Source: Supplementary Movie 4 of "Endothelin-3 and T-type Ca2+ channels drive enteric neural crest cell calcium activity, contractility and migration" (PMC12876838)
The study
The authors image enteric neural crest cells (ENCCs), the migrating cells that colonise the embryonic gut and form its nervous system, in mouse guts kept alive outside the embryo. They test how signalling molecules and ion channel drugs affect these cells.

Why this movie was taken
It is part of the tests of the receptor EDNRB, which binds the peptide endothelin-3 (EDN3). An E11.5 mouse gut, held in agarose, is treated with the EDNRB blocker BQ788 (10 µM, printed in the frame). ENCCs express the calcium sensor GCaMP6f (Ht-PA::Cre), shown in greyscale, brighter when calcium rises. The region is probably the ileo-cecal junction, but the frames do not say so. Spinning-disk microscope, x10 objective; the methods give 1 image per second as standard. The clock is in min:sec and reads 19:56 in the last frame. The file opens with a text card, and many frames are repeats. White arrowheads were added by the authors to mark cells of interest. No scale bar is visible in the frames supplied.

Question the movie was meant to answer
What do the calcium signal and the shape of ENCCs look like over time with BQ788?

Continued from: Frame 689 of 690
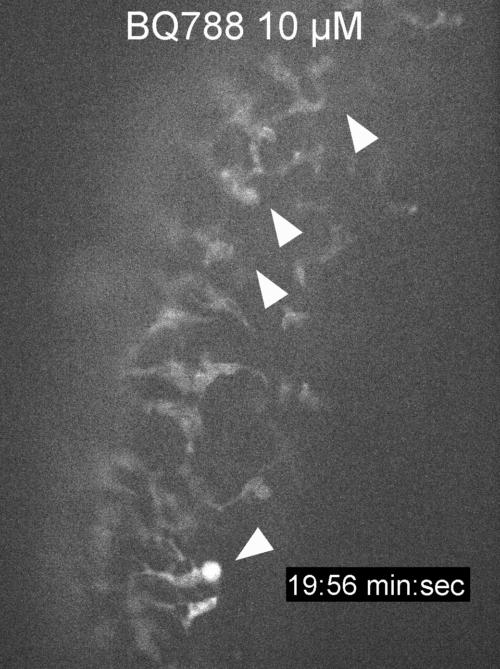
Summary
Enteric neural crest cells (ENCCs) form a branching network through the gut mesenchyme, probably held by cell contacts and matrix adhesion. EDN3 acting through EDNRB could support both calcium release and adhesion. Under control, single cells and small groups fire about six strong transients per minute, mostly lasting 8–12 seconds. At 03:00 the whole field, cell-free background included, brightens by about 7%, and from 03:28 to 04:04 the gut shifts slightly, so the burst of 03:12–03:52 may partly reflect handling. After the BQ788 label at 04:08, firing pauses for about a minute, returns strongly at 05:28–06:08, then thins to about two transients per minute after 15:00. Strong events continue to the end (16:48, 17:52, 18:20, 18:48, 19:20, 19:48). The process at the second arrowhead keeps its reach until 09:24, is blunt by 10:20 and a stump by 12:44. The third-arrowhead process shortens after 12:36, leaving a compact body, and an open cell at the fourth arrowhead compacts into a rounded one between 04:16 and about 10:00. The cell corner at the first arrowhead recedes throughout, beginning before the label.

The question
The movie answers in part. For shape, the answer is clear locally: the second-arrowhead process withdraws while its base stays bright, and cells at the third and fourth arrowheads become compact. This agrees with earlier reports of ENCC rounding under BQ788 (cited in PMC5131347). Several links and thin processes persist, so rounding is not universal, and the withdrawal at the first arrowhead under control shows that some turnover is normal. For calcium, strong transients become roughly two to three times rarer, while the brightest stay as bright as before: activity fades in frequency but does not stop. Bleaching, focus changes, and a clock jump from 12:56 to 15:00 limit the comparison. Only about three undisturbed control minutes exist, with no untreated gut followed for 20 minutes, so neither change can be firmly assigned to EDNRB blockade.

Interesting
First, the clearest retraction affects free-ended processes, while many links joining cells at both ends survive. Contacts may resist myosin tension after matrix grip weakens; EDN3 strengthens β1-integrin adhesion and steadies ENCC protrusions in culture (PMC5131347). Confidence is low to moderate, because the authors selected the marked cells. Tracking every process blind, with N-cadherin or integrin blockade and a myosin inhibitor, would test this.

Second, the firing order between the first two arrowheads repeats: elongated cell, neighbour, then strand, at 03:36–03:48 and again at 05:40–06:04, the second time without tissue movement. Loop corner and bridge, which fired in sequence at 03:12–03:28, each also fire alone, so they are probably separate cells. Gap-junction or ATP signalling is plausible, but some members also fire alone, so any coupling is loose. Confidence is low to moderate. Faster imaging with mosaic labelling, gap-junction or P2 receptor blockers, and stimulation of single cells would test it.

Third, calcium firing and shape separate. The second-arrowhead strand fires at 06:04 without retracting, and its stump fires at 18:48 without regrowing. In another movie of the study, ENCCs rounded by removing extracellular calcium still flash when given EDN3, which points to internal stores. Resting calcium or adhesion signalling might govern shape more than individual transients. I am moderately confident in the separation, but not in its cause. A ratiometric calcium sensor with a membrane marker, plus a vehicle control, calcium chelation and Rho-kinase inhibition, would test it.

